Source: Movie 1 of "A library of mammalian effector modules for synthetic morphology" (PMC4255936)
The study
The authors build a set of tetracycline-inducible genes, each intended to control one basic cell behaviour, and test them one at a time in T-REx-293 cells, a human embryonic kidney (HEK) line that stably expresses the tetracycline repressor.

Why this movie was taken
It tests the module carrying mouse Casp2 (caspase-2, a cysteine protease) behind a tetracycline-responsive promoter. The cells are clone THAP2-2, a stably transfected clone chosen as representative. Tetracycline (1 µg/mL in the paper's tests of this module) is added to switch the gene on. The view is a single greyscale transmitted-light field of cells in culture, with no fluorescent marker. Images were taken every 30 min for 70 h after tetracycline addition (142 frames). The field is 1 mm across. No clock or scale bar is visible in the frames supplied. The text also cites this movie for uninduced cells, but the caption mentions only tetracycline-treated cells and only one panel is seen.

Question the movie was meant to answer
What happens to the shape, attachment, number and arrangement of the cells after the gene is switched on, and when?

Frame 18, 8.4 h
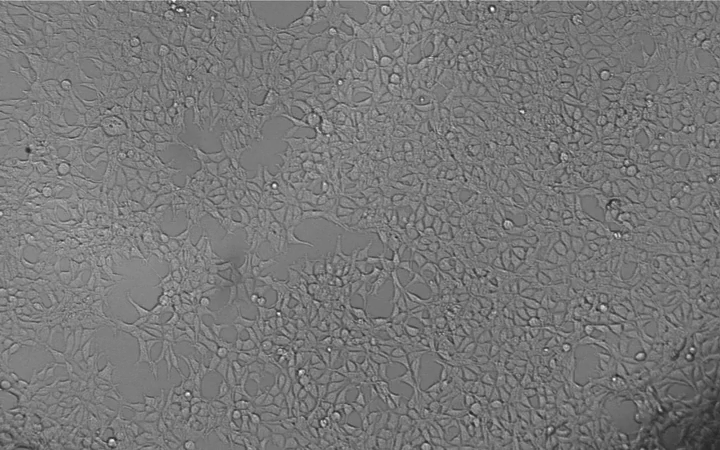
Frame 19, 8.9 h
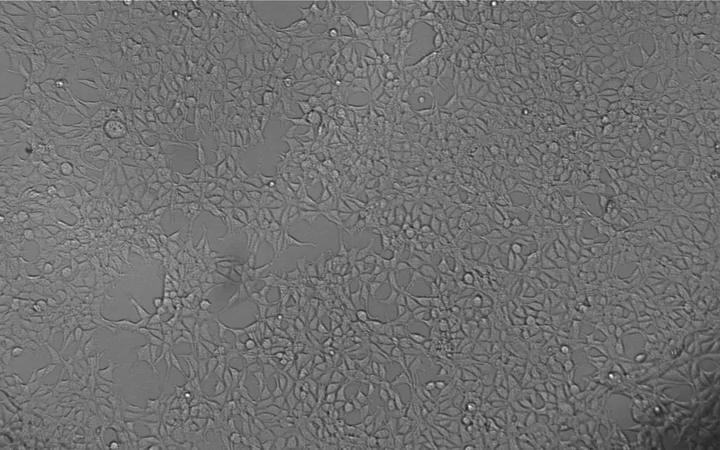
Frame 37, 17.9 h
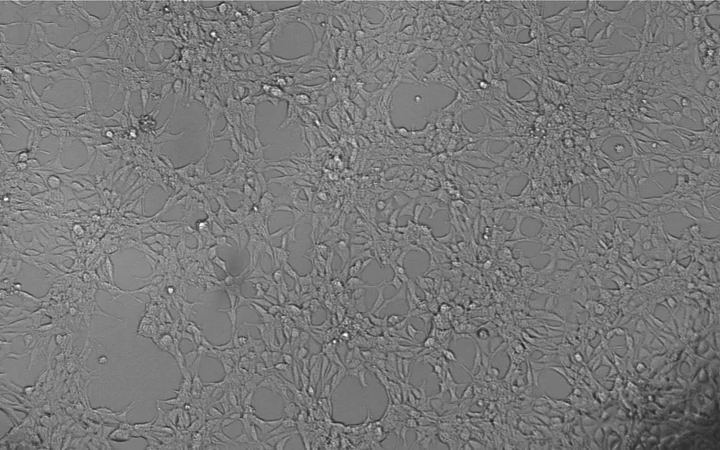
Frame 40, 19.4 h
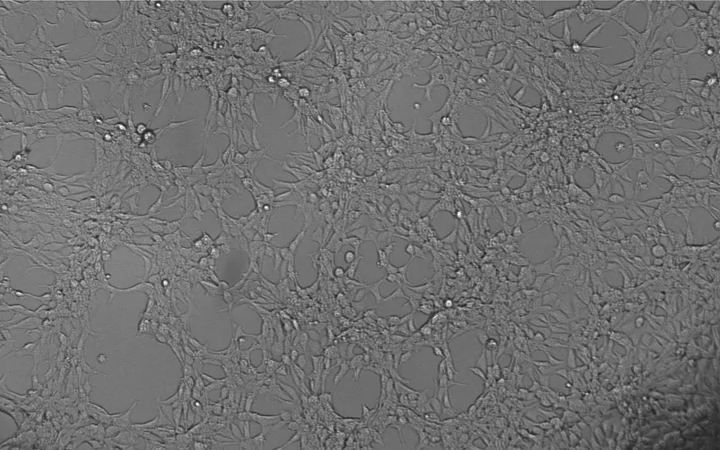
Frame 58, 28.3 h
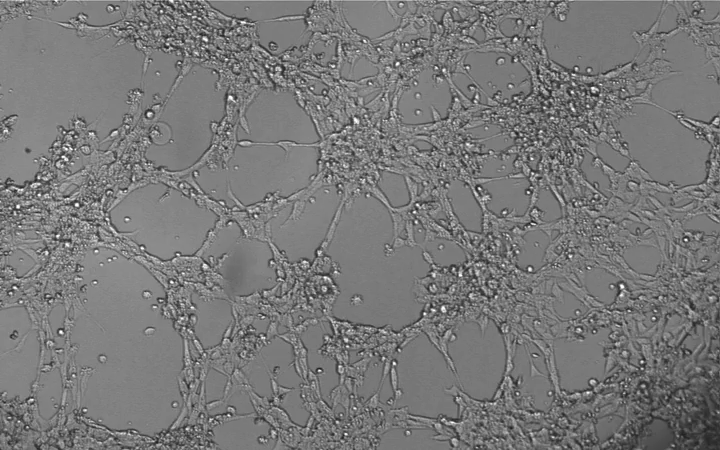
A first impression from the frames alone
Field-wide retraction into cords comes hours before the main rise in dying-looking cells. Seen: from about 15 h smooth round holes open across the sheet and cells become drawn out into cords, while most stay attached and unblebbed. Granular clumps and refractile bodies multiply mainly from about 21-25 h. If death came first, holes should form where cells had already rounded or detached. Established: caspase cleavage of ROCK1 raises actomyosin contraction, but normally with blebbing, which most cells here lack. Inference: sublethal caspase-2 activity may weaken substrate grip or raise tension before commitment to death, so the module may first act as a morphology effector. Crowding of this clone is the main rival.

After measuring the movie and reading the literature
Cell sheet pulls into cords before most death
In one film of one field of human kidney cells given a switchable caspase-2 gene, the nearly closed sheet pulls apart into cords and clumps from about 16 hours, and most rounded, dying-looking cells appear some 3-6 hours later; why it pulls apart was not tested.

What cannot be said comes first. There is one movie of one field, with no uninduced sister well, dead-enzyme clone, caspase reporter or adhesion marker. The movie can show order and movement, not cause.

The retraction is real. After tetracycline the sheet spreads and bare area falls from 14% to 4-5% by 9-15 h, then reverses, leaving baseline at 15.9 h and reaching 21% by 23.8 h. Attached, spindle-shaped cells are drawn out around smooth holes while others pile into clumps. Pooled optical flow carries material out of future holes beyond all 1000 shifted masks. Hole by hole, 32 of 38 show outward flow around opening against 14 of 38 earlier, though only 15 of 38 individually exceed their null.

Most dying-looking bodies come later. Bare area leads refractile bodies in 10 of 11 tiles at quarter-maximum and 11 of 11 at half-maximum, but in only 7 of 11 at 10%, and the field-wide onsets differ by just 1-2.5 h. 'Hours before' is right for the bulk of death, not for its first signs.

The first reader's test was whether holes form where cells had already rounded. In general they do not: future holes held 137 refractile bodies against 290 expected, and 31 of 38 had fewer than matched areas. Yet 23 of 38 held at least one, and only 8 of 38 had none inside or at the rim, so single early deaths as triggers are not excluded. Nor do dying clumps visibly pull the sheet first: convergence is strong by 15.9 h, while refractile bodies become enriched there only from 20.4 h, with 6 of 20 foci as exceptions.

I favour a caspase programme that loosens grip or raises tension before rounding. Fig 3b fits, with adherent cells falling about 40% between 12 and 24 h; Q-VD-OPh largely restores covered area at 48 h, but was not imaged at 15-25 h. Against it, 15 of 38 hole sites were already bare at 0-1 h, and uninduced and inhibitor-rescued cells also show gaps, so ordinary HEK gap formation contributes. Wild-type sheets with tetracycline stay closed to 18 h, a weak control.

The paper reports death and falling adhesion, not this order. Caspase-7 control of detachment in fibroblasts is the nearest opened result (PMC3710246). This is a new case of a known kind; a sublethal shape-making role for caspase-2 remains untested. An uninduced sister well, plus inhibitor added at 12-16 h with washout, would decide it.

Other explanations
(1) Early, visually silent deaths weaken or tow the sheet, about 20%. For: granular foci at 13-14 h; 30 of 38 holes had a refractile body inside or within 10 px beforehand; 6 of 20 convergence foci were already enriched. Against: 14 of 20 foci were not, clumps converge first, and holes are depleted. Refractility cannot see early apoptosis. (2) Crowding, medium exhaustion or handling retracts HEK sheets, about 20%. For: 15 of 38 sites were bare at 0-1 h, so many holes reopen at old weak spots; uninduced THAP2-2 has bare patches (Fig 3a); Q-VD-OPh-rescued cells still look gappy (Fig 3c). Against: uninduced cells rise about 3-fold to 48 h (Fig 3b); wild-type sheets stay closed to 18 h. (3) Holes left by visibly dying cells in place, under 5% as the general cause; 7 of 38 holes were not depleted, so it may apply to some. (4) Focus, drift or display artefact, under 2%.

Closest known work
Nearest opened: PMC3710246 (passages), serum-withdrawn mouse fibroblasts, where caspase-7 is needed for detachment and caspase-3 for efficient killing. Same: attachment is a separable, caspase-controlled step. Differs: dead cells stay attached there, while here retraction precedes most visible death; no caspase-2, no sheet. Left as new: the timed, sheet-wide retraction into cords ahead of most rounding in one Casp2-induced HEK field. PMC12609614 (passages): non-lethal caspase-6 needed for endothelial elongation under flow; a caspase-2 inhibitor had no effect, which gives no support to a shape role for caspase-2. Listings only, not opened: PMC4352034, low-level caspase-3 and loss of keratinocyte adhesion; PMC10329692, shrinkage and neurite retraction in stressed neuronal cells. From memory, untested: matrix release before blebbing; FAK and ROCK1 cleavage. Searches found no direct match.

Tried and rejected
Visible death in place as the general cause of holes: rejected (137 against 290 expected; 31 of 38 depleted). 'Holes free of dying cells': rejected, since 23 of 38 had a refractile body inside; an earlier tally within 4 px gave 27 of 38, and random placement predicts 29.4 inside. 'Death absent at 15 h': rejected. Fine-texture fraction as a blebbing measure: dropped as non-specific. First-draft tile lag at 25% ('all positive'): wrong, it is 10 of 11. Other movies as matched controls: rejected. 'Most cells unblebbed' cannot be counted at this resolution.

